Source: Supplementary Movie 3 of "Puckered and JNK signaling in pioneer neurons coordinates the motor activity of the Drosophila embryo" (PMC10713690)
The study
The authors ask how JNK signalling and its negative regulator, the phosphatase Puckered (Puc), relate to the structure of the Drosophila embryonic ventral nerve cord and to the movements embryos make before hatching. They film muscle activity in living embryos of different genotypes.

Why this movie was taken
It shows a late (stage 17) embryo lacking puc function (label pucE69), for comparison with normal embryos. Muscles are seen through GFP protein trap markers at the muscle Z-lines (G203, ZCL2144 or both), shown in grey; a contraction brings neighbouring muscle units closer together. It is a single panel, a confocal view at the embryo's middle plane, so muscles of the two sides lie along the upper and lower edges. A marks anterior (left), P posterior (right). The methods give 200 ms per frame and 1000 frames per acquisition; no clock is printed, and about half the file's frames are repeats, so real timing is uncertain. The scale bar length is not stated for this movie.

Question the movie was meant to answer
What muscle movements, if any, does a puc mutant embryo make, where, and how are they organised along the body and between the two sides?

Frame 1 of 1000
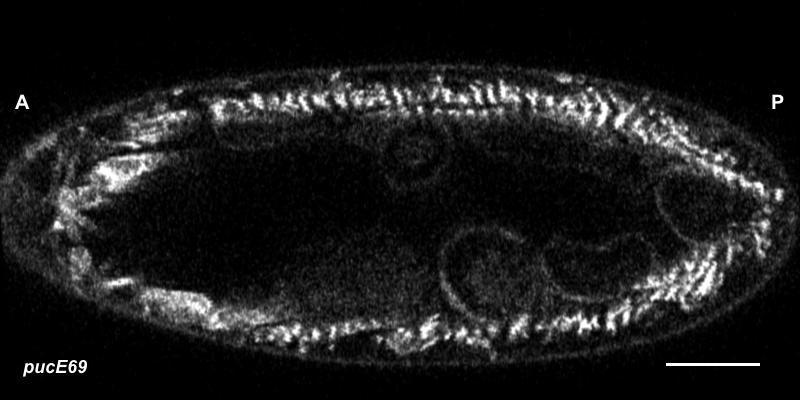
This puc mutant embryo has built a striated body-wall musculature: Z-line GFP resolves into serial bars along both flanks, so its fibres have assembled sarcomeres. Each segment normally carries a repeated set of muscles anchored to the cuticle and driven by motor neurons in the ventral nerve cord. In normal embryos, first twitches arise in the muscles themselves; later, nerve cord circuits link segments and sides into waves of contraction that rehearse larval crawling. Puc is a phosphatase that switches off JNK, so its loss should leave JNK signalling too active. The movie tests whether muscles in such an embryo still contract, and whether the contractions are coordinated.

At this moment the bars run almost continuously along one flank, while those of the other are more broken and clumped in its anterior half. That difference might reflect disordered muscle, local shortening or simply how the optical section cuts the fibres. Dense, longer fibres near the head are probably head and pharyngeal muscles, and the faint rings inside are probably gut loops outlined by thin visceral muscle. A single frame cannot separate contracted from resting muscle; movement must be judged from Z-lines and neighbouring segments drawing together.

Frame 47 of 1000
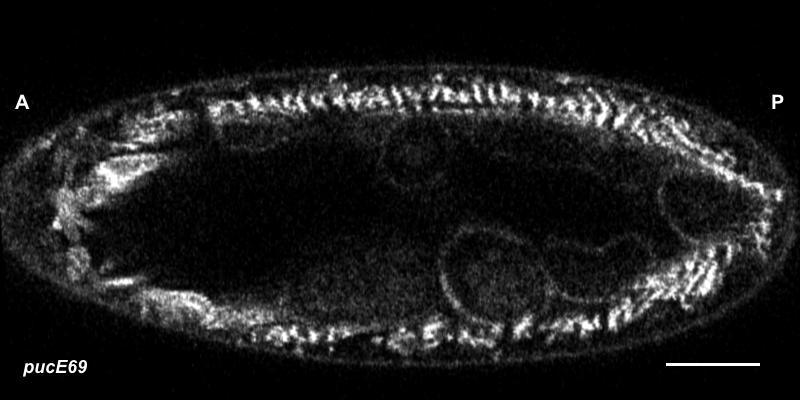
This puc mutant embryo is active from the start, in small local movements on both flanks. Over the interval the anterior Z-line bars of the two flanks creep headward together while midbody bars creep slightly tailward, so the front half of the body slowly lengthens, as if settling after an earlier contraction. On top of this, the posterior part of the continuous flank bows slightly inward for about ten frames (around 9–19) and returns.

At about frame 25 the midbody muscle on the broken flank moves abruptly. Its Z-line clumps fill out into a rounded mass, the strand in front lifts inward off the body wall, and both settle back over the next 10–15 frames. In normal embryos filmed for the same study, a one-sided contraction looks similar, with one muscle unit drawn inward and a dark space opening beneath it. A brief local contraction is therefore the likeliest reading, although fibres tilting through the optical section could add to it.

The large gut profile nudges tailward at the same moment, while the gut loop behind it keeps its shape. The two flank movements occur at different places and times, so neither a wave nor left–right pairing is visible.

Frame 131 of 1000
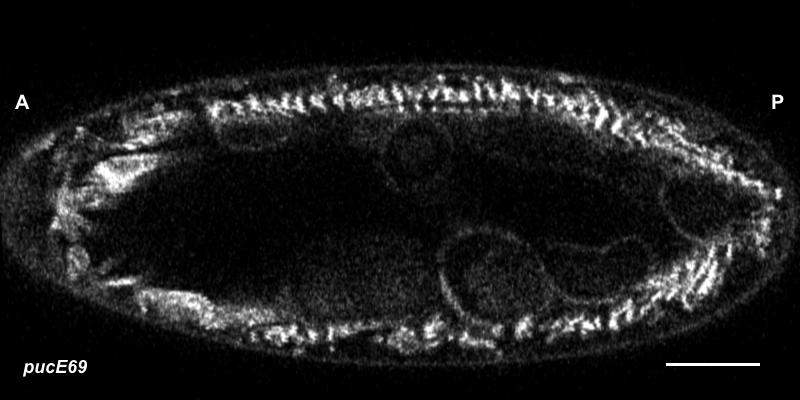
The midbody muscle on the broken flank makes a second abrupt movement, much like the one around frame 25. After a long quiet stretch, broken only by two faint changes in the band behind the head (around 53 and 85), the strand lifts inward at about frames 113–117 and the mass behind it rounds up. Both are already sinking by the end of the interval. The rise takes only a few frames and the fall is slower, as expected of a muscle that contracts and then relaxes, though tissue passing through the optical section could contribute.

Much of the body shifts very slightly tailward with this event, and the large gut profile moves furthest, so the pull or pressure is transmitted through the body cavity. The gut loop itself hardly changes shape.

At the very end, posterior muscle on the opposite, continuous flank starts to draw inward and headward while the bars in front of it stay put. Two sites on opposite sides are therefore active within about 15 frames, but they lie far apart along the body and the segments between them do not shorten in turn. This looks like separate local contractions rather than a crawl-like wave.

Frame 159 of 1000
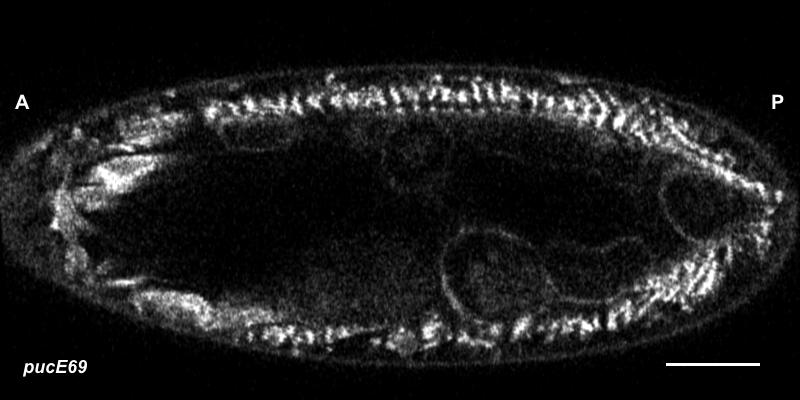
Muscle activity appears first on the continuous flank and then at the front of the body on both sides. The posterior part of the continuous flank bows inward to a peak at about frame 135, by roughly 0.6% of body length, and is back in place by about 145. The matching level of the broken flank does not follow, so this is a one-sided local contraction, or a local pull on that muscle. Meanwhile the midbody muscle of the broken flank finishes sinking back from its earlier lift.

At the very end the anterior body jerks headward on both flanks between two successive views. The first trunk bars of the continuous flank move furthest, about 0.5% of body length; the movement fades along the midbody, and the tail hardly changes. The mouth muscles move only about half as far as those first trunk bars, so the fibres between them have probably shortened and stretched the trunk behind. Because both flanks move together, this is a bilateral head movement, unlike the one-sided events. Near-simultaneous motion could come from paired head muscles or from mechanical linkage; it does not show that nerve cord circuits coordinate the sides.

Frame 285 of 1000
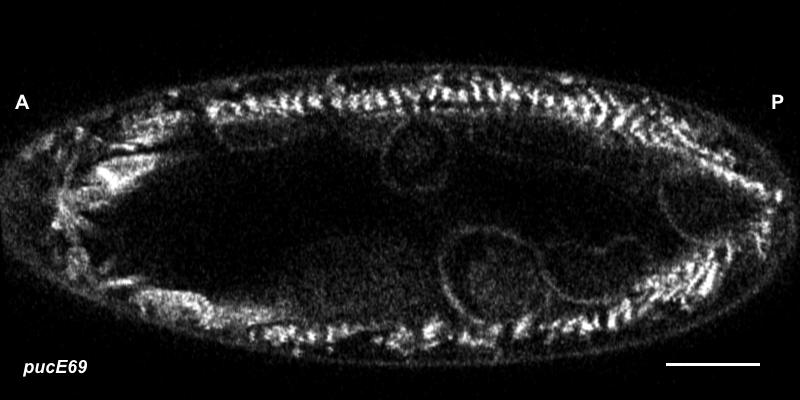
The head movement relaxes slowly and is then repeated. Over about 50 frames the anterior bars of both flanks drift back tailward, recovering about half to three quarters of their shift. At about frames 219–223 they jerk headward again by a similar distance, and afterwards return slowly until about frame 280. A fast pull followed by a slow, bilateral return fits a brief contraction of head muscle with elastic recoil of the stretched trunk; fluid pressure could produce part of it.

The second jerk comes with a separate change further back. Posterior muscle on the continuous flank bows inward at almost the same time, peaks near frame 227 and relaxes by about 235, while the bars between it and the head movement do not shorten in sequence. Head and posterior trunk can therefore be active together without a wave joining them, and whether their timing is shared or accidental cannot be told from one coincidence.

Midbody muscle on the broken flank stays near rest, and the band behind the head dims briefly around 277. The gut loops keep their shape. The embryo is thus intermittently active in this stretch, not paralysed.

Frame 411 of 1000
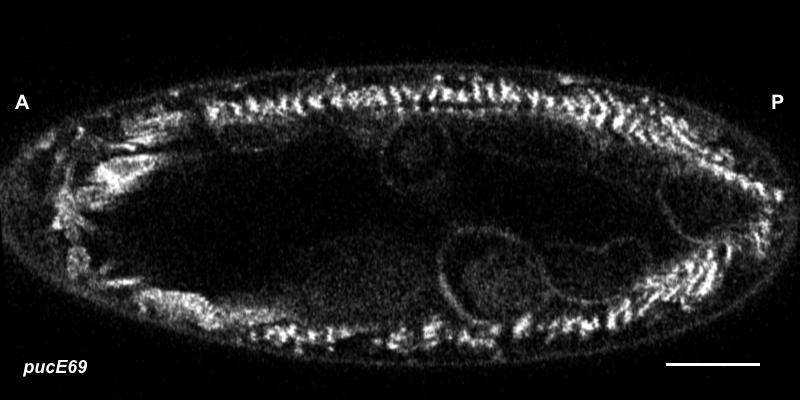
The broken flank is almost quiet in this interval, while the posterior part of the continuous flank makes several small, brief inward movements. The clearest come at about frames 373–383 and 395–405, when a stretch of Z-line bars bows inward and slightly headward, by about 0.3–0.4% of body length, and then returns within about ten frames. Weaker ones appear around 327, 341 and 361. The middle of that flank keeps its place and the tail bars move little, so the force is local; repeated short contractions of posterior muscle are likely, though a small pull from deeper tissue is possible.

On the other side only one short stretch, just anterior to midbody, shifts slightly inward around frame 331. It lasts less than ten frames and has no large partner. Head and mouth muscles stay at rest.

The motor system is therefore recruiting muscle weakly and on one side at a time rather than being wholly silent. The gut loop near the tail keeps nearly the same outline throughout, so visceral muscle is not visibly reshaping it. None of this shows whether nerve or muscle starts the twitches, or whether excess JNK signalling weakens them.

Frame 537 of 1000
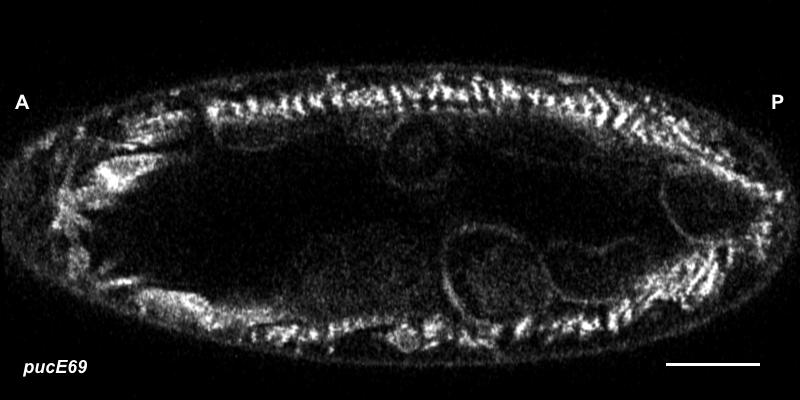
A longer one-sided contraction probably begins at midbody on the broken flank. The body wall is nearly quiet until then, apart from two brief inward movements of the posterior continuous flank, the clearer one at about frames 507–515. At about frames 521–523 the scattered Z-line clumps of the midbody unit gather into a compact, rounded mass, and the strand in front becomes continuous and lifts off the body wall. This repeats the form of the events near frames 25 and 115, but here the lift is still held, and growing, when the interval ends.

Normal embryos in the same study show one-sided contractions as a single unit drawn inward with a dark space beneath it, so active shortening is the likeliest cause; fibres swinging into the optical section could account for part of the change. The large gut profile shifts tailward at the same step, and posterior trunk and tail muscle move slightly with it, probably passively.

The opposite flank shows no matching contraction at this level and no neighbouring unit has joined. The site can clearly be activated again and again, which argues against complete paralysis, but the movement does not spread.

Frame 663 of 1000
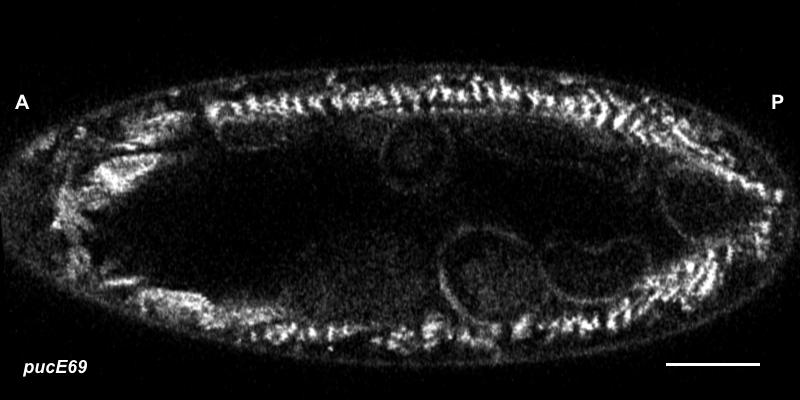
The midbody muscle on the broken flank stays lifted for a long time, and within that period it is reactivated at least twice. The strand bows slowly further inward until about frame 565, dips, then lifts abruptly again at 579–583 and sinks over the next 20–30 frames. When it has almost reached the wall, it rises once more at 629–633, with the mass behind it closing up against the next clump, and falls quickly back by about 645. Each rise takes only a few frames and each fall is slower. That sequence fits repeated contraction and relaxation of one muscle unit better than passive settling, although some fibres also tilt through the optical section.

The large gut profile jumps tailward with the lift at 631 and drifts headward as the strand sinks, so body wall and gut are mechanically linked; which drives which cannot be seen.

Neither neighbouring unit on the broken flank lifts with it. The posterior continuous flank makes one small inward movement of its own around 539–555, at a different level of the body. The pattern is a prolonged, one-sided bout of local activity with no wave and no visible left–right pairing.

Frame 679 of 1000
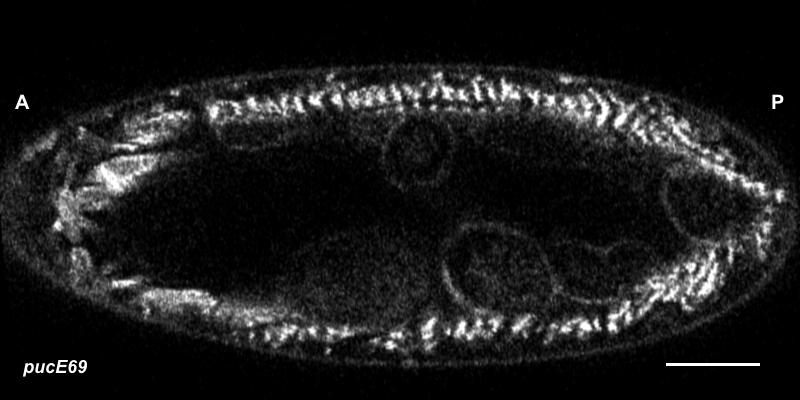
Two further parts of the broken flank become active in quick succession, neither of them the midbody unit that moved before. At about frames 669–673 the rear end of the dense muscle band behind the head pulls inward and opens a dark space beneath it. At 677–679 the muscle unit just behind the midbody site, beside the large gut profile, changes abruptly. Its loose clumps draw inward and become a regular row of upright bars.

Local contraction at both places is likely, since each change is fast and confined to about one unit; part of the new row may be fibres entering the optical section. The midbody unit between them is not recruited, and its mass becomes a little thinner, perhaps because it is being stretched. The activity therefore skips segments and is not a wave, even though the anterior site moves first.

The gut profile begins to edge tailward with the head-band change and jumps further, by about 0.7% of body length in all, as the second unit moves. Its shift thus accompanies contractions at different sites, which suggests pressure transmitted through the body cavity. The opposite flank shows no matching local shortening.

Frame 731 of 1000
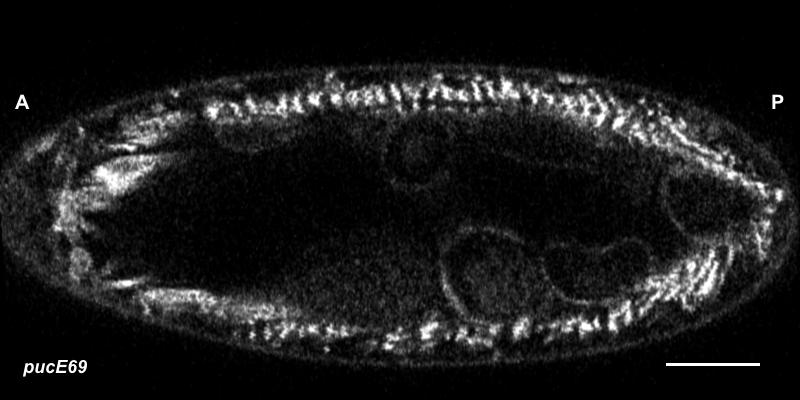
Activity moves between several muscle units on the broken flank instead of simply dying away. The unit beside the large gut profile keeps its upright row of bars only until about frame 685 and then loosens, most of the change taking a few frames. As it releases, the midbody unit just in front lifts slightly at 685–689 and sinks again by about 700. Neighbouring units are thus active one after the other, from back to front, but over two units only. Release of one could also simply let its neighbour spring back.

The band behind the head relaxes partly until about frame 700, then abruptly pulls inward again at 703–707 and stays drawn in, leaving a dark space between it and the body wall. The fast onset and sustained hold suggest contraction of head or anterior trunk muscle.

In the last frames posterior muscle on the opposite, continuous flank begins to bow inward, well away from these sites. The gut profile drifts back headward, while the tail loop keeps its outline. Several units can evidently be recruited in this embryo, but the activity stays brief, local and unpaired between the sides.

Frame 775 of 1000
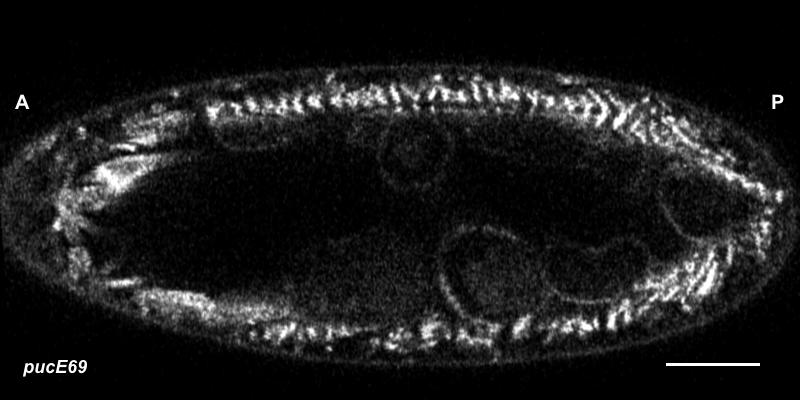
Small contractions continue on both flanks, at different levels. The posterior part of the continuous flank is bowed inward at the start, reaches its peak at about frames 735–739 and returns by about 745, repeating the brief movement it made earlier in the recording. As it ends, the unit just anterior to midbody on the broken flank draws inward. From about frame 741 its Z-line bars rise off the body wall, stay raised around 750–760 and settle by about 775. This rise is slower than the abrupt midbody events, so weak tension or fibres tilting through the optical section may contribute.

The band behind the head remains drawn in for most of the interval, then lowers toward the wall between about 755 and 770, which fits gradual relaxation of a sustained contraction. The midbody unit itself stays in its loose, clumped state.

The two flanks are active within a few frames of each other, but one movement is posterior and the other anterior, with no sequence linking them across the body between. Left–right pairing at one level is not seen. The large gut profile drifts headward as the anterior muscles settle.

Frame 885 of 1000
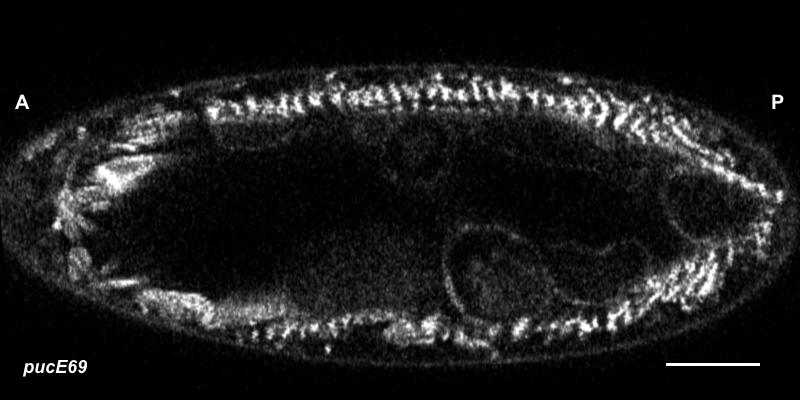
The embryo becomes more active, with several units contracting in turn on the broken flank and one on the other side. The band behind the head pulls inward again at 777–781 and relaxes by about 805. A few anterior Z-line bars of the continuous flank then dip inward at about 807–813 and return. As they do, the unit at nearly the same body level on the broken flank lifts at 815–819, with a smaller lift at midbody. This comes closest to left–right alternation, but a single occurrence could be chance.

The two neighbouring broken-flank units then take turns. The midbody unit lifts slightly around 857 and sinks as the anterior unit lifts at about 863. By 871–883 the anterior unit has bowed far inward over a dark space, and the landmarks at its two ends lie about 9% closer together than when it later lies flat, so this muscle is truly shortening. At 885 it drops back in a single step, and in that same step the midbody mass compacts and its strand lifts, with the gut profile moving tailward. The handover runs backward along the body over two units; neural sequencing or simple mechanical pull could explain it.

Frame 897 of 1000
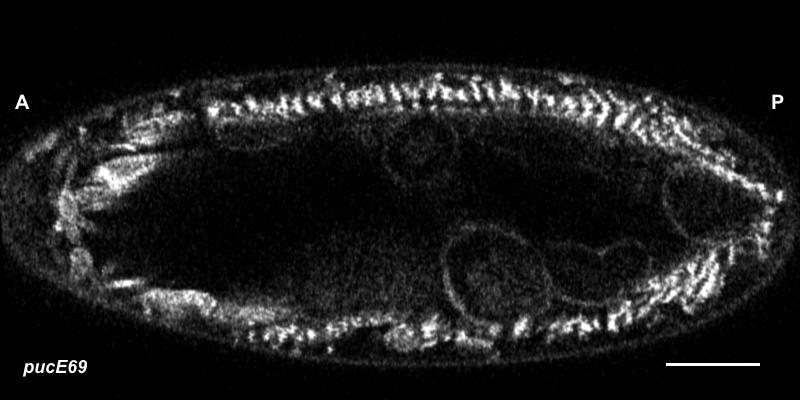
The midbody muscle on the broken flank goes through one contraction and the start of its release. The strand bows further inward until about frames 887–891, widening the dark space beneath it while the mass behind closes up against the next clump. It then sinks by about half its height by the end of the interval, as the mass draws back into a smaller oval. The anterior unit that was bowed inward just before now lies flat, so the two neighbours are again in opposite states.

Normal embryos of the same study show the same form during a one-sided contraction, with the active unit arched inward from the wall. The arch therefore does not require slack fibre or pressure from inside; here the ends of the unit hardly move, so some out-of-plane pull is also possible.

Near the end, at about frame 895, the band behind the head pulls inward in turn. It lies beyond the quiet anterior unit, so this is not a continuous wave. The large gut profile stays displaced tailward near the peak and starts back as the strand sinks. The opposite flank shows no matching local contraction.

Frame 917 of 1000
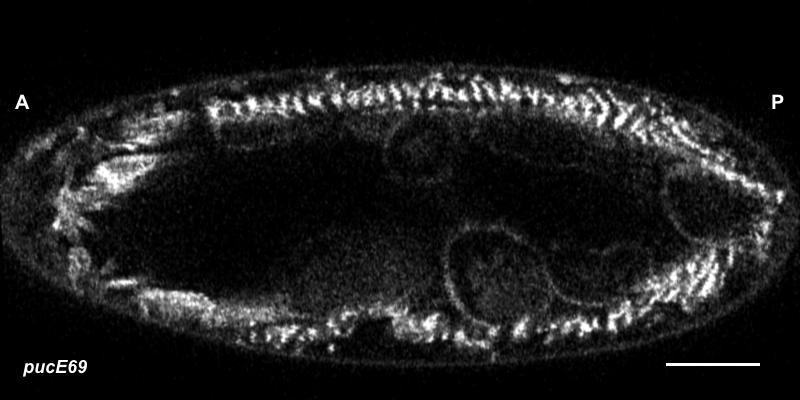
The midbody muscle on the broken flank contracts again before it has fully relaxed, so activity at this site is building into a short series. The strand sinks until about frame 905 but keeps a shallow arch, lifts abruptly at 907, holds through mid-interval, then bows still further inward at 915–917, its strongest excursion so far. With that last step the rounded mass behind it loses its outline and closes up against the next Z-line clump, as expected if the unit shortens as a whole. The stepwise rises with partial relaxation between them resemble contractions adding to one another.

The bright spot at the wall in front moves only slightly and the anterior unit stays low, apart from a brief partial lift near 915, so the force is still mainly local. The band behind the head relaxes partly from its own contraction.

The large gut profile returns almost to rest as the strand sinks near 903, then moves tailward in step with the new lifts. Muscle and gut are therefore mechanically coupled here, with no visible lead of one over the other. Bars on the opposite flank keep their spacing and no wave follows.

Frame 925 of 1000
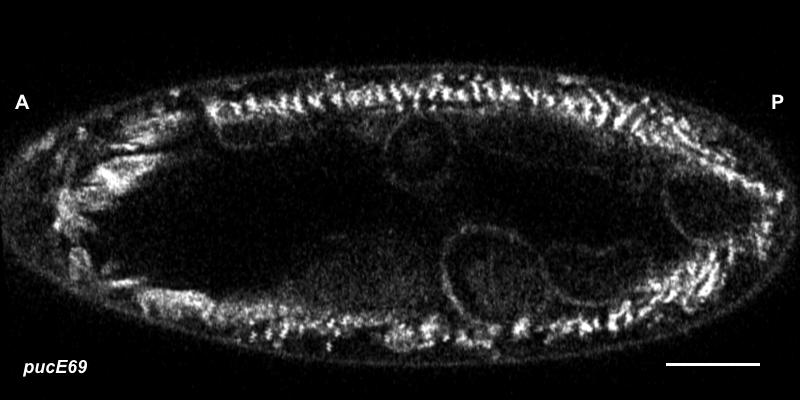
The midbody unit on the broken flank releases, and activity begins to pass to its anterior neighbour. The high arch holds until about frame 921, then drops within two or three views to an almost straight row of Z-line bars, while the mass behind it separates again into an oval nearer the body wall. As it falls, bars of the unit just in front start to lift off the wall and join this row, so by the end both units lie at an intermediate level.

Relaxation of the midbody muscle with contraction starting in front would give this picture, and the direction, from back to front, is that of a forward crawl. Only two neighbouring units are involved, however, so it is at most a fragment of a wave. A mechanical explanation is also open: tension held by one unit may be taken up by the next when it lets go.

The large gut profile edges headward as the midbody unit relaxes, as expected if the earlier contraction had displaced it. Opposite-flank bars barely change, so the sequence stays on one side.

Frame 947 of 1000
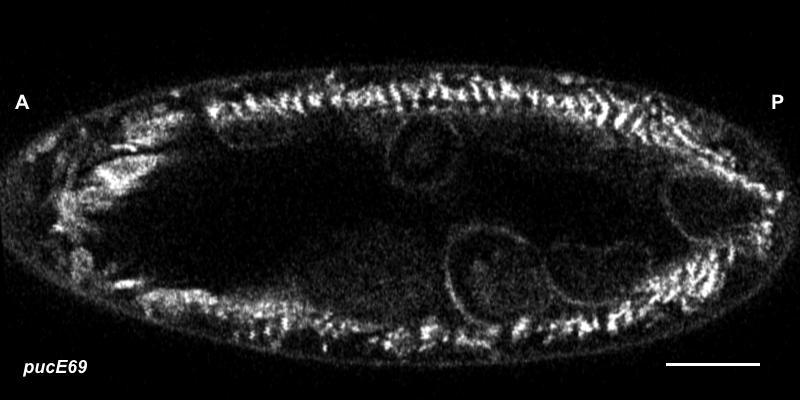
The anterior neighbour on the broken flank now contracts while the midbody unit lies flat, completing a back-to-front handover over two units. By about frames 927–931 its Z-line bars have gathered into a steep cluster and bowed inward over a dark space. They spread back into a lower row between about 933 and 943, then gather again abruptly at 945–947. In this second contraction the bright spot at the rear of the unit is drawn headward while bars at its front stay near their resting place, bringing them about 8% closer together. That is direct evidence of muscle shortening rather than tissue sliding through the optical section.

At about frame 943, just before the second contraction, the band behind the head also pulls inward, and the large gut profile begins to move tailward. Two anterior sites are therefore active almost together, which could reflect shared drive or one pulling on the other.

The handover is an incomplete sequence: units behind midbody do not precede it, and the opposite flank keeps its spacing. In normal embryos partial waves appear before complete ones (PMC3631234), so this fragment could be an immature or a disrupted form of the same behaviour.

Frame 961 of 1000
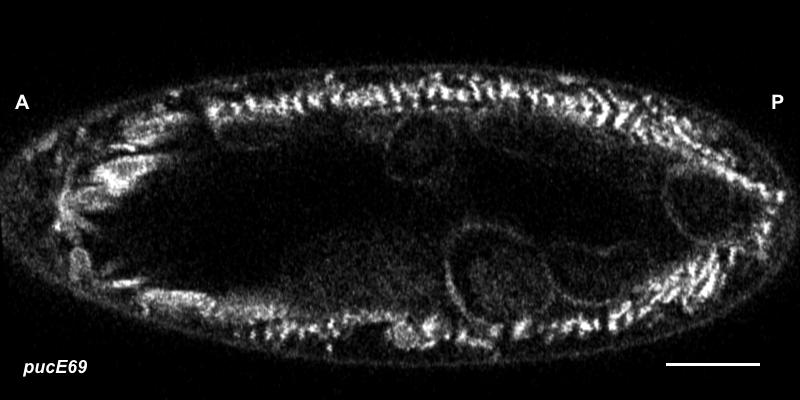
Activity on the broken flank returns from the anterior unit to the midbody unit. At about frames 951–955 the midbody strand lifts quickly off the body wall into a level row of Z-line bars, and it arches a little further by 961 while the mass behind it rounds into a compact oval. The anterior cluster lowers over the same period, more gradually, and the bright spot between the units moves back tailward. The two neighbours thus exchange states once more, this time in the front-to-back direction.

Handover has now run both ways between the same two units, so it does not carry a fixed direction as a forward crawling wave would. Local excitation passing back and forth or mechanical pull between coupled muscles could explain it; the movie cannot separate them.

The band behind the head is still drawn in. The large gut profile, already displaced by the preceding anterior activity, moves slightly further tailward as the midbody unit lifts, while the tail loop keeps its shape. Bars on the opposite flank keep their spacing, so the exchange stays one-sided.

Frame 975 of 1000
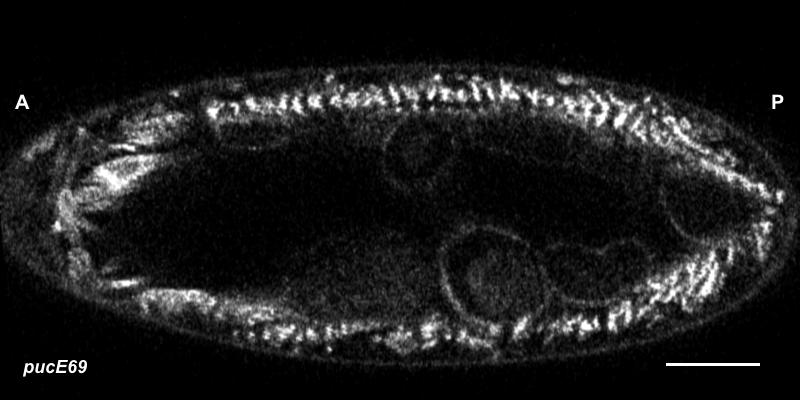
The midbody muscle on the broken flank relaxes, and this contraction ends without a further handover. The strand holds its arch only briefly, sinks toward the body wall over about 10 frames and settles into a low, tapering row of Z-line bars, while the mass behind it loosens from a compact oval. The anterior unit also continues to lower, so for the first time in this active period both neighbours approach rest together. The bright spot at the wall stays near its resting place, so the embryo is not simply drifting.

The large gut profile edges steadily headward as the strand drops, as it has after earlier lifts, and nearly regains its starting position. Gut and muscle clearly share the movement; contraction of the unit could displace the gut, or changing pressure inside could move both. The band behind the head lowers partly, then is less settled again near the end.

Opposite-flank bars keep their spacing and no unit behind midbody shortens. The repeated contractions have therefore been exchanged between neighbouring units but have not travelled the length of the body or crossed to the other side.

